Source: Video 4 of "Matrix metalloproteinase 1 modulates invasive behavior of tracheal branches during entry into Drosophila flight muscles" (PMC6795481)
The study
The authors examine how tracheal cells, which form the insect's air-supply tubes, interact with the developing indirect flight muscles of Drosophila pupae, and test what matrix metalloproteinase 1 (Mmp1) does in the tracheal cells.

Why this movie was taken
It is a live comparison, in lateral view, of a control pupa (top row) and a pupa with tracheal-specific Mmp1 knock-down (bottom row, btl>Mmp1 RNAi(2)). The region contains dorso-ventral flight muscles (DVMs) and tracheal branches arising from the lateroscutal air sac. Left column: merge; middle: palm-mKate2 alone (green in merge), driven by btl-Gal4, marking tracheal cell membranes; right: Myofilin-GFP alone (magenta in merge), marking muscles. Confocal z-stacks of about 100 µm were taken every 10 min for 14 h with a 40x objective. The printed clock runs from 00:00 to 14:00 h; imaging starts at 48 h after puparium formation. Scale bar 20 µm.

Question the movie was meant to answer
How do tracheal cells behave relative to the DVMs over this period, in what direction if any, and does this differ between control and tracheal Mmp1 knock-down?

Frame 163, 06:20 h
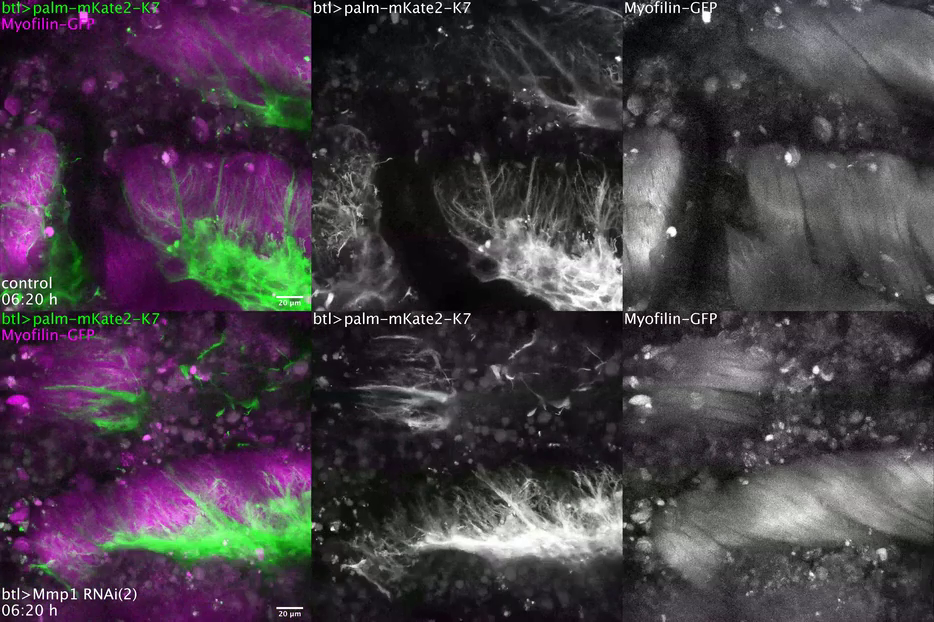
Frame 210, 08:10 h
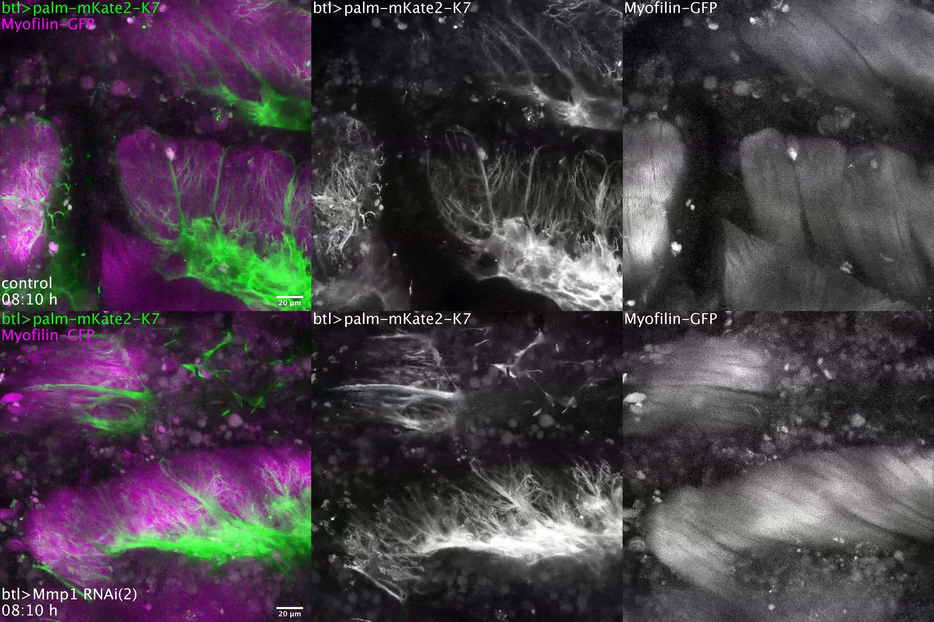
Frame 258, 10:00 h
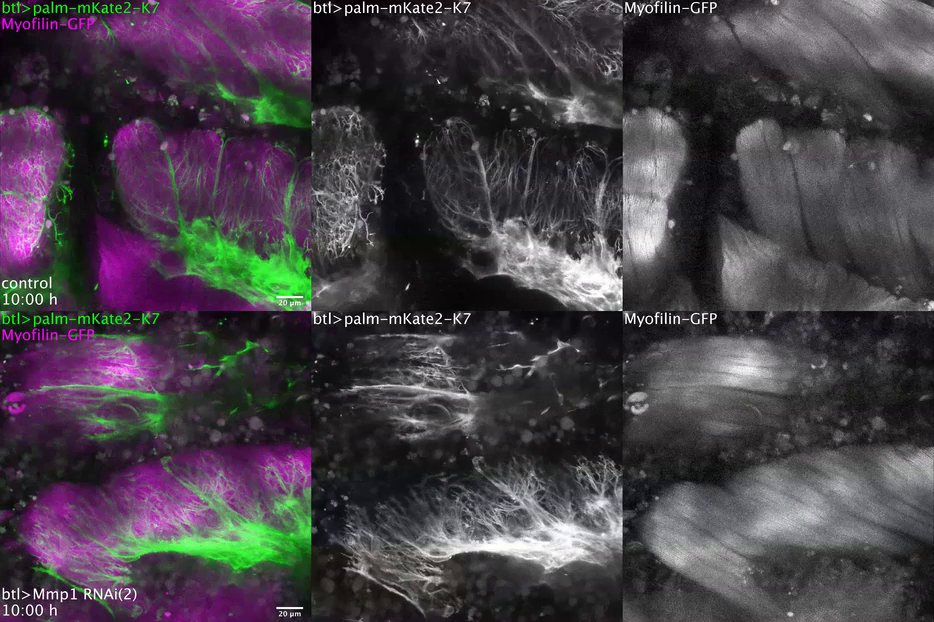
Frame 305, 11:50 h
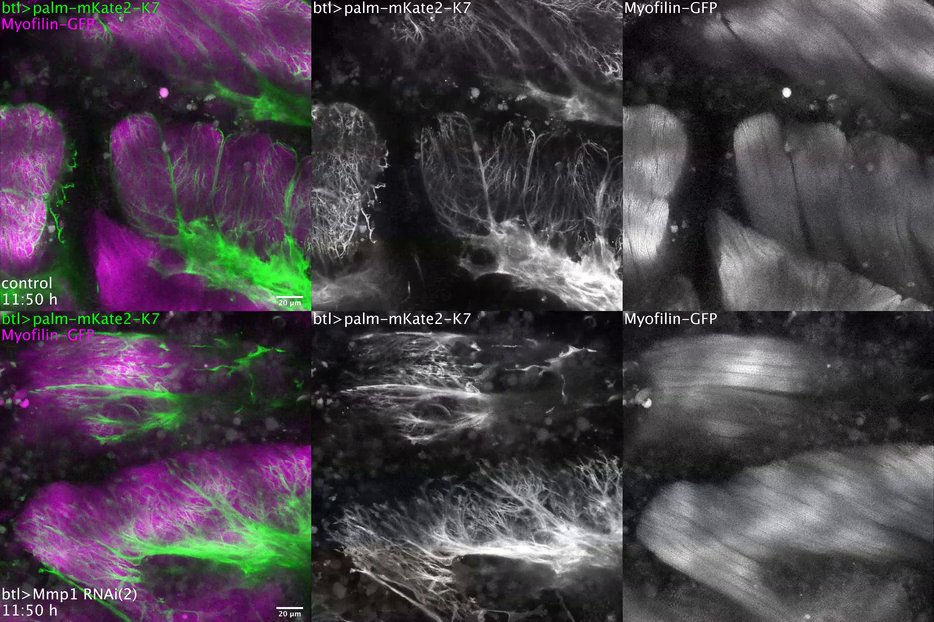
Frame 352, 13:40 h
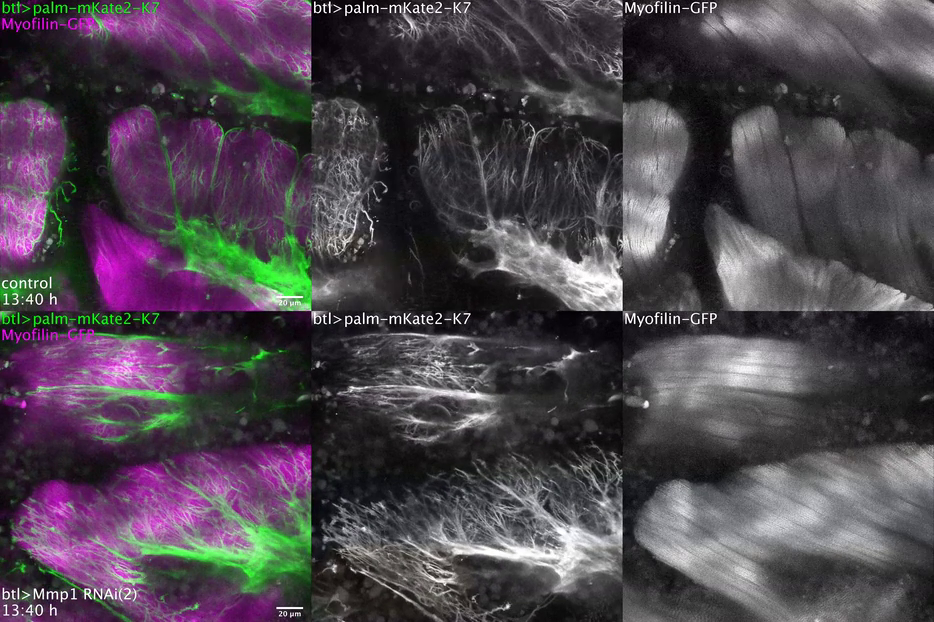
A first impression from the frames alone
A muscle touching the main tracheal mass stays almost free of branches. Seen: as this muscle comes into view with strong Myofilin-GFP, it borders the palm-mKate2 mass but carries almost no visible branches through 14:00 h, while the DVM on the other side of the same mass is densely covered. Proximity to a tracheal source is therefore not enough for tracheation here. Inference: the muscle may secrete less Branchless, be at a different stage, have a different matrix, or be supplied from a hidden face. It could also be a non-flight muscle such as a leg or direct flight muscle, which would explain fewer branches.

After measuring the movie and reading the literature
Muscle beside air tubes stays nearly branch-free
In one control pupa, a muscle lying beside the air-sac mass stays almost free of visible air-tube branches while neighbouring flight muscles fill with them, perhaps because it is not a flight muscle, but its identity and its contact with the mass could not be tested.

The tests that would settle the explanation could not be run: no fate marker, no z-stack, and no second animal with this muscle in view. The attempt to read fibre type from sarcomeres failed, and fibre-cleft spacing does not separate this muscle from the DVMs.

The observation itself holds for one muscle in one control pupa. In 55 of 55 distinct images from 05:10 to 14:00 h, a wedge-shaped muscle beside the tracheal mass has less branch-like palm-mKate2 signal than each of three DVM regions: median 0.022 of its area against 0.33, 0.44 and 0.65. It does not fade, since its Myofilin-GFP more than doubles. DVM branches added at a fifth of their contrast raised its score in 12 of 12 trials, whereas a tenth was mostly missed. A dense arbor would therefore have been seen, unless lost in recording or compression; a very faint one would not. "Almost free" is the right wording: the score reaches about 0.09 at the end, and two or three thin lines cross its left part. The area under the mass could not be judged. Mass and muscle overlap by about 2-16 um in the image, but contact in depth is unknown.

The likeliest reason is ordinary. The source paper states that tracheae invade only fibrillar muscles, not other Drosophila muscle types, and flight muscles made tubular by salm knock-down lose internal tracheae. The bare muscle may be such a tubular muscle, perhaps the jump muscle, whose ordered fibres run from leg to notum. I put this at about 65%, and the jump muscle at about 40%; both rest on inference. A flight muscle supplied from a hidden face or tracheated later is the main rival, at about 22%. Two dim muscle areas in the knock-down row score 0.29 and 0.34 and do not repeat the bareness, though haze makes them a poor test. Videos 3 and 5 show no comparable muscle.

So the first reader's statement that proximity is not enough is only partly supported. Seen: one near-bare muscle close, in the image, to a mass that supplies its neighbours. Untested: its identity, true contact, and any role of Branchless, matrix or timing.

The paper's text passages and Figures 1-4 with the supplements to Figures 3 and 4 do not show or plot this muscle. What remains new is a live example, in one pupa, that may illustrate a published rule. Next: the full z-stack with Salm and bnl reporters, followed to eclosion.

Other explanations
1) Another DVM, deeper, supplied from a hidden face, or tracheated later: about 22%. For: the display may be a plane or thin projection of the 100 um stack; fine lines appear late; cleft spacing overlaps that of DVMs. Against: all three DVM regions already carry dense branches at 05:10 h, and the wedge GFP is bright. Needs the z-stack; not run.
2) Loss of red signal under the mass, or compression erasing weak branches: about 8%. Against: most of the measured ROI lies outside the mass, and branches at 20% contrast are detected in 12 of 12 trials. For: 10% contrast is missed, and implants were made after compression, so loss before that is not tested.
3) A flight muscle with less Branchless or a different matrix: about 5%. No data here bear on it; bnl reporter and matrix label needed. Either could also be the mechanism under the leading explanation.

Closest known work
PMC6795481 (source; opened) is the nearest: it states that invasion is restricted to fibrillar muscles and shows that salm loss abolishes it in adult IFM. What is left as new is only a live view, in one control pupa, of a naturally near-bare muscle beside the air-sac mass; whether it is the same rule depends on the untested identity. Peterson and Krasnow 2015 is the primary source for the rule, known here only through the source paper; not found by search, not opened. PMC12874454 (opened by keyword and a long passage): jump muscle tubular, two columns of fibres; no tracheae in what was read. PMC9636386 (opened by keyword): jump muscle tubular with lower salm; no tracheal comparison in passages returned. PMC4671713 (opened by keyword): fibrillar IFM and tubular TDT; no tracheae in passages returned. PMC8027795 (opened, word search): only cites the source paper. PMC6597753 (opened by keyword): IFM morphometry.

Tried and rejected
Fibre width as a sign of fibre type: my first draft compared wedge clefts with only the strongest DVM clefts; with all clefts listed the ranges overlap, so this is withdrawn. Sarcomere period by FFT: clear only in the knock-down DVM (4.4 px, peak/background 47); wedge not above gap. Knock-down row as replicate: scores 0.29 and 0.34, not bare, but contaminated. Videos 3 and 5: no comparable muscle. GFP edge sharpness as a focus test: wedge edge 12, 9, 5 px against DVM 19, 14, 15 px at frames 230, 300, 361; edges slope differently, so weak. Searches for jump- or leg-muscle tracheation found no direct comparison.

